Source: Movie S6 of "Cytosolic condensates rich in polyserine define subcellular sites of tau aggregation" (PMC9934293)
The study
The authors use HEK293 tau biosensor cells, which express a fluorescently tagged tau fragment (K18) carrying the P301S mutation. They add tau seeds from the brains of tau transgenic (Tg2541) mice by lipofection, and ask how nuclear speckle proteins relate to the tau aggregates that form.

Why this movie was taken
It is one of the live recordings that follow PNN, a protein normally found in nuclear speckles, together with tau after seeding. Tau-YFP is green. PNN, tagged with Halo at its own gene, is shown in magenta (called red in the movie legend). Blue is a DNA stain marking nuclei, given as Hoechst for the matching SRRM2 recordings. Single panel. The printed clock runs from 00:00 to 23:50, read as hours:minutes since imaging began; frames are about 10 min apart. Scale bar 10 µm.

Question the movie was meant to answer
Where and when do tau aggregates appear in seeded cells, where is PNN over the same period, and is there any relationship in space or time between the two signals?

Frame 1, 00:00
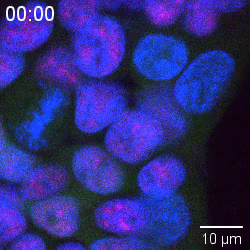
These HEK293 cells carry a pool of mutant tau repeat domain (K18 P301S fused to YFP) that normally stays soluble. The brain-derived seeds can act as templates, recruiting that pool into growing aggregates, so conversion should appear as diffuse tau-YFP collapsing into bright foci. PNN, which takes part in pre-mRNA splicing and mRNA processing, normally concentrates in nuclear speckles, the condensates rich in splicing factors that lie between chromatin regions. The experiment asks whether PNN keeps that address once tau aggregates.

At the start, tau still looks soluble: its signal is weak and even through the cytoplasm, extends into some nuclei, and forms no clear bright foci. Aggregates too small to resolve, or outside this optical plane, remain possible. PNN is essentially nuclear, a diffuse pool with brighter patches that are probably speckles, and I see no distinct cytoplasmic accumulation. Its level varies between cells; a few nuclei near the colony edge show almost none, perhaps because tagging or Halo labelling is uneven.

The colony is dividing. One cell has its chromosomes gathered into a plate, near metaphase. Speckles are known to disassemble in mitosis, so dividing cells should spread PNN through the cytoplasm even without tau aggregation. This cell shows neither PNN patches nor a dispersed PNN haze, so it is probably another PNN-poor cell and cannot report that release.

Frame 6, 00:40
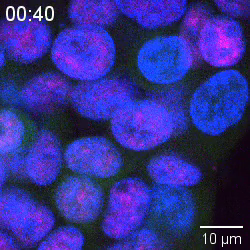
Tau has not visibly converted yet: tau-YFP stays diffuse in the cytoplasm and some nuclei, with no bright foci. One cell beside the dividing one shows a stronger cytoplasmic rim of tau, but the rim is smooth, so this is probably a higher-expressing cell moving into the plane. Any seeds that have reached the cytosol have not built aggregates large enough to resolve here.

PNN remains nuclear, as a diffuse pool with shifting brighter patches. Speckles can move and fuse, but nuclei are also rotating and drifting through the plane, so these shifts need not be remodelling. The PNN-poor nuclei stay poor, which favours a lasting difference between cells, such as incomplete tagging, over a momentary focus effect.

The mitotic cell holds its plate to 00:10, its chromosomes draw into a shorter, compact mass by 00:20, and only faint smudges remain at 00:30. It probably entered anaphase while turning or leaving the plane, but I cannot see segregation directly. It carries almost no PNN throughout, so it says nothing about how PNN returns to daughter nuclei.

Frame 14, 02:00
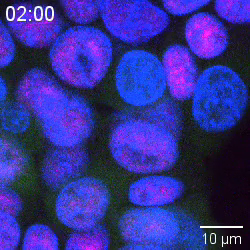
Tau conversion is still in its lag phase, as far as this plane shows: two hours into imaging, tau-YFP remains smooth in the cytoplasm and no cell holds a bright focus. The higher-expressing cell beside the earlier mitosis, inside the colony, keeps a stronger but even signal, so a large tau pool alone has not produced visible aggregation. Seeds may still be escaping the lipid carriers, or templating assemblies too small to resolve.

PNN stays in the nucleus. A compact PNN-rich nucleus rises into focus between the two PNN-poor ones, which remain poor although sharply focused, strengthening the case for a lasting cell-to-cell difference. A small round PNN-poor nucleus also appears by 01:30 close to where the PNN-poor mitotic cell vanished; it is probably a daughter, which would mean the low level is inherited. In a larger nucleus, a DNA-poor hollow, probably a nucleolus, becomes clearer and contains little PNN, while PNN patches lie in the surrounding nucleoplasm.

The cells are crawling and their nuclei sliding over one another, so changing PNN patches mostly reflect new optical sections. This gives a baseline of nuclear PNN before visible tau aggregation.

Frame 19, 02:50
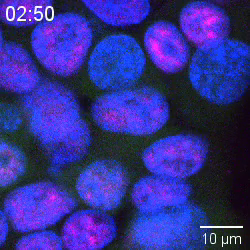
Tau is still in its lag phase. Nearly three hours in, tau-YFP remains faint and smooth in the cytoplasm, and no cell in this plane holds a bright focus. In the higher-expressing cell deeper in the colony, tau also seems to fill the nucleus apart from a darker hollow, probably a nucleolus. Soluble tau therefore appears to share the nucleoplasm with PNN before visible aggregation, so later aggregates could in principle form in either compartment.

PNN stays nuclear. In the compact PNN-rich nucleus, a broad central signal resolves by 02:20 into an arc around a PNN-poor centre, and this pattern persists to 02:50. The arc probably represents speckle-rich nucleoplasm beside a nucleolus, brought into view as the nucleus turns and slides, rather than speckles newly fusing.

The crowded cells keep rearranging: a buried nucleus sharpens into focus below a PNN-poor neighbour, bringing its own patchy PNN. Nothing yet links PNN's distribution to tau conversion.

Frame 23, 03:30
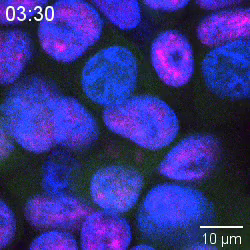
Tau remains in its lag phase at three and a half hours: tau-YFP is still faint and smooth in the cytoplasm, and no cell in this plane has built a visible focus.

PNN remains overwhelmingly nuclear, but from 03:20 two faint PNN-channel spots lie in the tau-containing cytoplasm between nuclei, with little DNA stain, and they are still there at 03:30. Tau is not enriched at them, so they are not evidence of recruitment to aggregates. They could be small PNN condensates left over from a mitosis, Halo ligand held in vesicles, or a blurred nuclear edge, since a neighbouring nucleus had just shifted away from that area.

In the compact PNN-rich nucleus, the dark centre sharpens into a DNA-poor hollow with PNN around it, which strengthens the nucleolus reading. Nearby, a narrow, PNN-poor strip of DNA emerges from beneath a nucleus and broadens by 03:30. It may be condensed chromosomes seen edge-on or a grazing section through a nucleus; I cannot call it a division.

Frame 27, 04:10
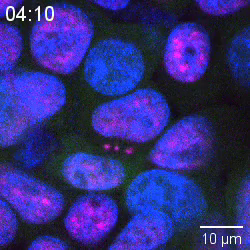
Some PNN signal now sits in discrete cytoplasmic bodies with no visible tau enrichment. The two faint spots of 03:30 sharpen into compact puncta by 03:40, and from 04:00 three line up beside the shallow indentation of a bean-shaped nucleus. They stay separate and lack DNA stain, so they are not a blurred nuclear edge. Their sharpening and the third spot's appearance could reflect growth, or simply movement into the focal plane.

Speckle proteins are known to form cytoplasmic granules in mitosis, and some may persist afterwards, so these are plausibly cytoplasmic PNN condensates; Halo ligand trapped in vesicles remains possible. Tau-YFP is still smooth around them, so visible tau aggregation is not needed for them to be there, though tiny aggregates could be hidden.

Most PNN remains nuclear, with distinct patches around the nucleolus-like hollow in the compact nucleus. The dim DNA strip becomes a rounded haze without segregating, favouring a grazing section over dividing chromosomes.

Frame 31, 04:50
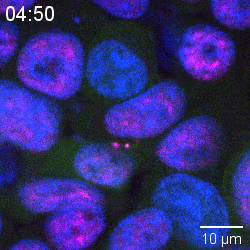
The cytoplasmic PNN bodies persist as separate objects, and one of them may be gaining the first tau. They dim and sharpen independently: the leftmost blurs at 04:20, a close pair is briefly resolved at the other end at 04:30, and two compact puncta remain in focus by 04:50. This probably reflects movement through the focal plane more than assembly or dissolution, and I cannot tell whether any have fused. At 04:50 one of these two carries a small tau spot over twice as bright as its surroundings, while its partner, equally rich in PNN, shows none. A single frame is thin evidence, but tau may be starting to convert right at a PNN body.

As the nuclei on either side shift, it is unclear which cell owns the bodies. Their position beside the nuclei fits condensates or vesicles holding Halo ligand. Elsewhere tau-YFP is smooth. A wider stretch of tau-containing cytoplasm opens beside the neighbouring nucleus, but without foci, so it looks like cell rearrangement rather than conversion.

Crowding is bending nuclei: an elongated one slides in and drapes over a PNN-rich neighbour, its PNN drawn into a streak. Both keep PNN inside, so deformation causes no visible leakage.

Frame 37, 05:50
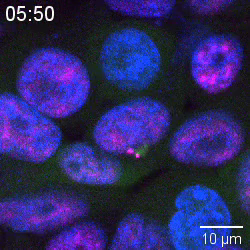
Tau is leaving its lag phase, and the first distinct concentration forms beside the cytoplasmic PNN bodies. Those bodies approach one another by 05:20. A faint tau haze appears next to them at 05:10–05:20, on the side of the body that carried a tau spot at 04:50. By 05:40 tau gathers into a small patch overlapping that body, and at 05:50 the patch is clearly brighter than the surrounding cytoplasm, with both puncta at its margin. The PNN signal, present from 03:20, therefore preceded the first tau hint by about an hour and a half and the clear patch by about two hours in this plane, so it was not simply collected by a mature aggregate.

PNN condensates may provide a surface where tau converts, but a shared perinuclear collection site, vesicles carrying seeds and Halo ligand, or an aggregate drifting into focus would also fit. The adjoining nucleus loses its indentation and comes to rest against the cluster while keeping most of its PNN. Elsewhere tau stays smooth. A PNN-poor nucleus becomes lobed without visible aggregates, so crowding or sectioning may explain its shape.

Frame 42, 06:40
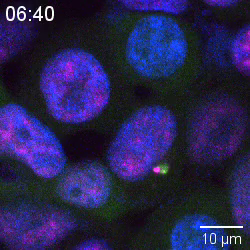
Tau conversion now looks real: the patch beside the PNN bodies persists and brightens from 05:50 to 06:40, becoming a compact focus 2–3 µm long, while tau elsewhere stays smooth. Soluble K18 is probably being templated onto it, though compaction of existing aggregate or better focus could contribute.

Three PNN bodies now lie around the tau. One overlaps it and is still distinct inside it at 06:20, then is hard to resolve; the brighter one separates slightly by 06:10 but abuts the tau again by 06:40. A third, fainter spot shows on the far side at 06:10–06:20, perhaps the third body seen earlier returning to focus. PNN and tau are therefore adjoining, only partly mixed domains, as if tau grew against existing PNN condensates, although a shared vesicle cluster still fits.

The whole cluster keeps pace with the oval nucleus as it turns and slides, so it probably belongs to that cell, held in its perinuclear cytoplasm. That nucleus keeps its PNN patches, showing no obvious drain. A neighbouring nucleus loses PNN and DNA signal together, so it is leaving focus.

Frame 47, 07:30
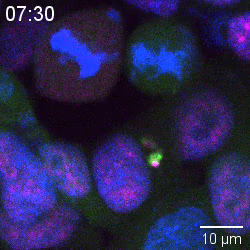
Two cells enter mitosis, and one shows how division itself releases PNN. Its round nucleus still holds PNN patches at 06:40; by 06:50 the chromosomes have condensed and PNN is spread thinly through the whole cell, so speckles dissolved around nuclear envelope breakdown. One cytoplasmic PNN punctum at 06:50, gone from this plane by 07:00, may be a mitotic speckle-protein granule, a plausible origin for the earlier bodies. The PNN-poor neighbour condenses by 07:00 and forms a plate by 07:10 without releasing visible PNN, supporting a real lack of labelled protein. Neither has reached anaphase by 07:30; small DNA spots off the first plate may be uncongressed chromosomes. Tau stays smooth in both, so mixing PNN with soluble tau does not promptly trigger visible aggregation.

Beside the oval nucleus, the tau focus dims at 07:00, then brightens, still abutting its PNN body. A fainter strand containing both signals extends from it by 07:30, either newly recruited material or a previously out-of-plane part.

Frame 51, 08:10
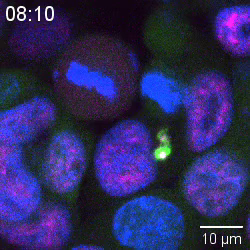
Tau conversion is speeding up at the established focus. Its section more than doubles, from about 7 µm² at 07:30 to 18 µm² at 08:10, and its faint strand becomes a lumpy arm with its own PNN body, while tau elsewhere stays smooth. Several frames of steady gain favour templated recruitment of soluble K18, though focus may contribute. The core's PNN body, at the tau's edge at 07:30, now lies within the outline of the tau. Either tau is growing around it, or the two overlap above or below one another as the cluster turns; one plane cannot separate these. The oval nucleus beside it still keeps its PNN patches.

The PNN-positive mitotic cell tightens its chromosomes into a straight plate that rotates without separating. Its PNN stays dispersed; small DNA spots at its edge may be uncongressed chromosomes delaying anaphase. The PNN-poor cell, still with a plate at 08:00, shows a compact DNA mass and a separate DNA-free tau lobe by 08:10. This is probably anaphase or later, but the sister chromosome set is not visible.

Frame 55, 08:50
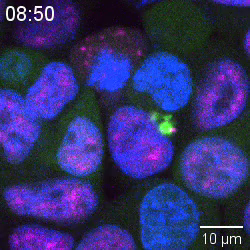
The PNN-positive mitotic cell is now gathering its dispersed PNN into granules. Its plate turns until 08:30 while PNN stays diffuse; the chromosomes blur into a broader mass at 08:40, and by 08:50 several PNN puncta dot the cytoplasm away from a compact DNA mass. The timing fits mitotic speckle-protein granules forming at anaphase or telophase, although the sister chromosomes are not visible. No tau is enriched at them, so PNN can condense in cytoplasm without visible tau aggregation, strengthening this origin for the earlier bodies.

The PNN-poor cell's DNA fades at 08:20, then appears as an expanding, textured nucleus, probably a daughter leaving mitosis, still without visible PNN.

At the aggregate, the PNN body shifts from within the tau outline to its rim by 08:40 and protrudes by 08:50, so tau has not enclosed it: they are abutting domains, with overlap depending on orientation. The tau core persists without clear further growth, while its arm bends and splits against the oval nucleus.

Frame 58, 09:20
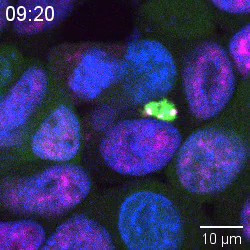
The aggregate is now in a rapid growth phase. Between 08:50 and 09:20 its thin arm thickens and brightens until arm and core form one lumpy body about 8 µm long and 30 µm² in section. Soluble K18 is probably being templated along the arm, although compaction or tilting into the plane could add to the gain. The tau signal inside the adjoining oval nucleus has slipped about a fifth below that of other nuclei, a first sign that this cell's soluble pool is draining.

PNN tracks the tau: one body sits in the core, one, already in the arm by 08:00, is prominent at the arm's end from 09:00, and by 09:20 a third lies along the edge between them. Three also lay here before tau, so the aggregate may have captured existing bodies, though recruitment of new PNN is possible. They remain discrete, not mixed evenly through the tau. The oval nucleus keeps its PNN as it turns beneath.

In the mitotic cell, granules are fewer and clearer at 09:00–09:10, then fade by 09:20. Its DNA rounds into a smoother mass without obvious PNN refilling, so mitotic exit is likely but unproven. Tau is not enriched at these granules, suggesting that PNN condensates alone do not trigger visible conversion.

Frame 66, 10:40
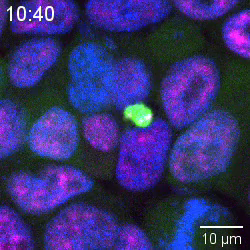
The aggregate is now consolidating rather than spreading, and it is emptying its cell of soluble tau. Tau fills the gaps between its lobes by about 10:00 and the body rounds from about 8 to 7 µm long by 10:40, its section holding near 30 µm². Over the same 80 minutes the tau signal in the oval nucleus falls from about four-fifths to just over half that of other nuclei. Since soluble K18 moves between nucleus and cytoplasm, the nucleus is probably losing tau to the inclusion; that confirms the oval nucleus as host and shows conversion continuing, perhaps as denser packing or growth out of the plane.

PNN stays in discrete bodies: three sit at the ends and nuclear-facing edge until 10:10, then the edge and far-end bodies appear to converge. The host nucleus turns its pole toward the aggregate and retains its PNN.

The earlier PNN-positive mitosis now looks complete. A small nucleus appears below the original DNA mass and accumulates smooth PNN from 09:50, while some PNN remains in the surrounding cytoplasm. This fits a daughter re-importing PNN before speckles mature; its likely sister slides behind the PNN-poor nucleus. Neither shows tau foci, so mitotic PNN granules have not visibly seeded tau here.

Another PNN-poor cell condenses its chromatin into threads by 10:10 and forms a plate by 10:30, with tau still smooth.

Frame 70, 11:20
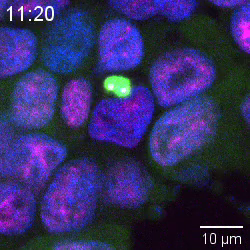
The aggregate has moved from growth into compaction. Its tau body stays about 7 µm long and its section no longer rises, but it smooths into a bean shape with its notch facing the nucleus. Little K18 seems to be left to add: tau in the host nucleus is now about half the level of other nuclei and still slipping, and the narrow cytoplasm around the aggregate is darker than that of neighbouring cells. Crowding could thin the cytoplasm, but not empty the nucleus of tau.

PNN sorts into two round bodies, one in each lobe. Three spots are resolved at 10:50, two from 11:00, so two may have fused or one left the plane. Staying discrete for so long suggests PNN-rich domains embedded in, or pressed against, tau rather than mixed with it. The adjoining nucleus becomes angular as its corner meets the aggregate, yet retains PNN patches.

The small presumed daughter elongates and strengthens its PNN, now with a brighter patch, consistent with speckles re-forming. The PNN-poor mitotic cell still holds a plate with stray chromosomes at 10:50, then leaves view, so its outcome is unknown.

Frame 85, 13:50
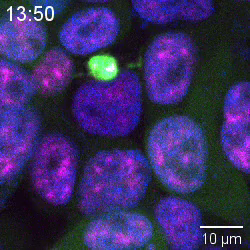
The aggregate matures into a single compact inclusion, and its cell's soluble tau runs out. By 11:50 its bean shape has rounded up, and by 13:50 it is about 6 by 7.5 µm, with a section roughly a quarter to a third larger. A small tau tuft at its edge is no longer distinct by 13:30, probably absorbed or turned out of view. Tau in the host nucleus drops to about two-fifths of its neighbours' level by 12:40, little above background, then levels off. The dark zone around the inclusion may include a gap between cells, but depletion of K18 does not rest on it. Thin tau strands cross this zone, faint at 12:30 and clear by 13:50, perhaps small aggregates in stretched processes; no transfer is visible.

One PNN body stays bright at the inclusion's margin while its partner becomes weak from 11:50, through fusion, dispersal or rotation. As the host nucleus rounds, its PNN dims by roughly a sixth, but its DNA stain dims by about as much or more. Dilution in a rounder nucleus or a focus change would do this, so selective speckle loss is not shown. The presumed daughter develops two sharp PNN patches by 12:30, consistent with re-formed speckles.

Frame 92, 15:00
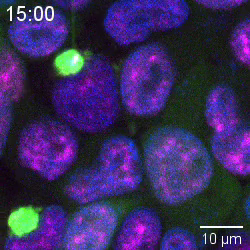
Tau aggregation in the host cell has reached a plateau: the inclusion stays compact, about 6–7 µm across, as the cell shifts with the colony. Soluble K18 in this cell is probably too depleted for fast growth, since both its nucleus and surrounding cytoplasm stay dark for tau. One PNN body remains at the inclusion's margin throughout, so the association is long-lived. The side strand draws in to a small tuft by 14:30, while a thin, straight tau process appears on the outer side and persists to 15:00. It may be a stretched cell process or retraction fibre; no transfer is visible.

A second inclusion of similar size enters the field from 14:00, already mature, pressed against its own nucleus. It shows no distinct PNN body in any of the sections it offers here, so a discrete PNN domain may not accompany every inclusion, though one could lie out of plane.

The first host nucleus keeps weak, fairly even PNN with one faint patch, while neighbours retain bright ones. Its DNA stain is fading in step, so dilution or focus may account for much of this, and nothing shows PNN moving from nucleus to inclusion.

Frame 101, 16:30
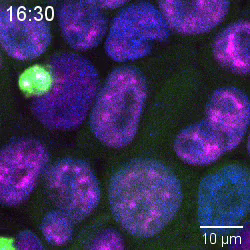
The inclusion grows slowly again, and its PNN is resolved as separate bodies. Its section rises steadily by about a quarter between 15:00 and 16:30, to about 8 by 6.5 µm. Fresh K18 made by the cell may be captured as it appears, which would keep the host nucleus as tau-poor as it is, though tilt of the inclusion could contribute. One PNN spot dominates until 15:30; a second is clear on the opposite side by 15:50, and a third lies close to the first by 16:10. Partners that seemed lost were therefore probably hidden by rotation, though newly formed PNN can't be excluded. Three long-lived, discrete domains suggest PNN trapped in or against tau, with little mixing.

The host nucleus still holds weak PNN with blunted patches, while a neighbour in the same plane shows sharp patches around its nucleolus-like hollow. The host's DNA stain has also dropped below its neighbours', so only part of the difference can be speckle loss. The outer tau process is gone by 15:50, probably retracted, broken or out of plane.

A bent nucleus narrows into a main body and a small PNN-containing lobe without tau foci, so nuclear distortion here doesn't require visible aggregation.

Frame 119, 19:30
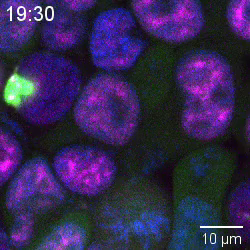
The inclusion is holding its size but not a fixed shape. It stays about 8–9 µm long and turns lobed and angular by 19:30, wedged into the edge of its host nucleus. With K18 still depleted from that nucleus, this looks like rotation or deformation of existing aggregate rather than rapid growth. Three PNN bodies are resolved within or against the tau for much of this time; they have neither visibly merged nor spread through it. The host nucleus's PNN falls to nearly half its neighbours', but its DNA stain to about three-quarters, so focus or dilution may explain part of the drop and true PNN loss looks modest.

A new cytoplasmic PNN punctum appears at 18:40 beside a PNN-rich nucleus in the lower part of the colony and is sharp at 19:00–19:20. Any tau at it is too faint to be sure of, so it resembles the bodies that preceded the first aggregate.

Next to it, a large, round nucleus retains PNN through 19:10, but by 19:20–19:30 its DNA is a ragged, condensed mass and PNN is spread thinly through the cell, fitting mitotic entry. That cell's tau stays smooth, so dispersed PNN again brings no prompt aggregation. Another inclusion shows at the field edge from 17:30 to 19:00.

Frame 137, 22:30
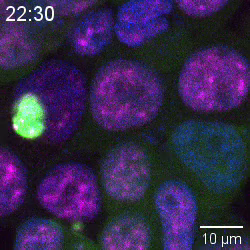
The inclusion is reshaping and probably still growing slowly: its arms form a deep notch at 20:00–20:30, show as separate lobes at 22:00 and pack into an ovoid about 7 by 10 µm by 22:30. Its section is about half again larger than at 19:30. Compaction would shrink it, so slow capture of newly made K18 or rotation is likelier; the host nucleus stays tau-poor. Small PNN bodies still sit at its margin. That nucleus keeps weak PNN yet shows a faint patch by 22:30, so any speckle loss is partial.

A second conversion may be starting. The lone cytoplasmic PNN punctum beside the PNN-rich nucleus lasts to 19:50, then leaves view. Tau beside the same nucleus brightens at points along its edge at 21:10–21:30, looks streaky at 22:00 and is a compact focus, 1–2 µm across, from 22:10, with weak PNN signal over it. I cannot follow the punctum into the focus, but the order, PNN first and tau later at one perinuclear site, repeats that of the first aggregate.

The PNN-positive mitosis probably completes: PNN lingers in cytoplasm at 21:00, then two similar neighbouring nuclei, likely daughters, carry grainy PNN by 22:30, without tau foci. The notched nucleus rounds up by about 20:40, so its bending was reversible.

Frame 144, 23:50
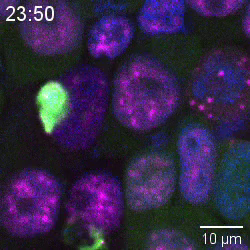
A second tau conversion is now established, again with a PNN body in it. The small focus beside the PNN-rich nucleus grows from about 22:40 into a strand by 23:10, then a bright branched arm beside a dark, vacuole-like hollow by 23:50. Templating of K18 is likely, though part may have drifted into the plane. From 23:10 a sharp PNN punctum sits on the tau, more than three times as bright as its surroundings. It could be the earlier cytoplasmic punctum, captured, but the gap in tracking leaves that a guess. The adjoining nucleus keeps bright patches; if it is the host, speckle loss is not immediate.

The first inclusion opens a cleft at 22:50, then draws into a teardrop about 12 µm long, probably by deformation or rotation, its section little changed. PNN bodies mark its margin at 23:20–23:30 and one is still resolved at 23:50. Its nucleus remains PNN-weak.

A PNN-positive cell shows a chromosome plate with dispersed PNN at 23:20–23:30, then cytoplasmic PNN granules around a broader DNA mass by 23:50, without tau. This repeats the mitotic granule sequence, so cytoplasmic PNN bodies need no visible aggregate. Association with tau is now clear in two places; causation remains open.

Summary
Soluble mutant K18 tau is converted by templating, while PNN cycles between nuclear speckles and, in mitosis, the cytoplasm. For nearly five hours tau-YFP stayed smooth and most PNN nuclear, but PNN spots appeared in perinuclear cytoplasm from 03:20 and were three clear bodies by 04:10. A hint of tau marked one of them at 04:50; tau gathered beside them at 05:10–05:50, formed a focus by 06:40, and grew from about 3 to 30 µm² in section by 09:20. It then rounded into an inclusion about 7 µm across. Meanwhile tau drained from the host nucleus, falling from about the level of other nuclei to two-fifths of it, near background, by 12:40. After a pause the section crept up, roughly doubling between 11:20 and 22:30, and ended as a teardrop at 23:50. Up to three discrete PNN bodies stayed within or against the tau. A mature inclusion entered the field at 14:00, and a second conversion began at about 22:00. Several cells divided, dispersing PNN without visible tau conversion.

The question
Largely answered for where and when. In the followed cell, tau converts beside the nucleus from about 05:20, at PNN bodies already present for some two hours, and one or more stay with it for over 18 hours. Near the second conversion a PNN punctum was present at 18:40–19:50, tau became focal at 22:00–22:10, and a sharp PNN body sat on it from 23:10, though the punctum could not be tracked through. The inclusion that entered at 14:00 showed no PNN body. Host nuclear PNN fell to just over half its neighbours' level, but DNA stain fell to about 70%, so much of that could be dilution or focus. Work in related biosensor cells reports that tau aggregates grow preferentially with cytoplasmic assemblies containing SRRM2 and PNN, which arise in or outside mitosis [PMC12934672]. This movie agrees in order and place; one plane and no unseeded control leave open whether PNN promotes aggregation or shares a collection site.

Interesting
1. Mitotic cells form cytoplasmic PNN granules (08:50, 23:50) that resemble the bodies present before tau, yet those seen here attracted no visible tau. In a companion recording (Movie S7), tau does gather among such granules in a dividing cell, so the seed or the cell state may decide. The granules are clear; their link to the earlier bodies is a guess. Track cells volumetrically from mitosis, with and without seeds, and block granule formation or clearance.

2. One inclusion empties its own cell's nucleus of soluble tau while neighbours keep theirs, and fast growth ends as the pool runs low. Fairly sure, since the loss is inside the host nucleus. The later slow growth may be newly made tau, which is unproven. Measure total tau-YFP per cell, block its synthesis, and photobleach the inclusion to test for exchange.

3. The inclusion stays pressed against its nucleus for 18 hours, and that cell is not seen to divide while others do. It could be held at an aggresome-like site near the centrosome, and might delay division. The position is clear; the rest is a guess from one cell. Label centrosomes and vimentin, disrupt microtubules, and compare division times across many cells.

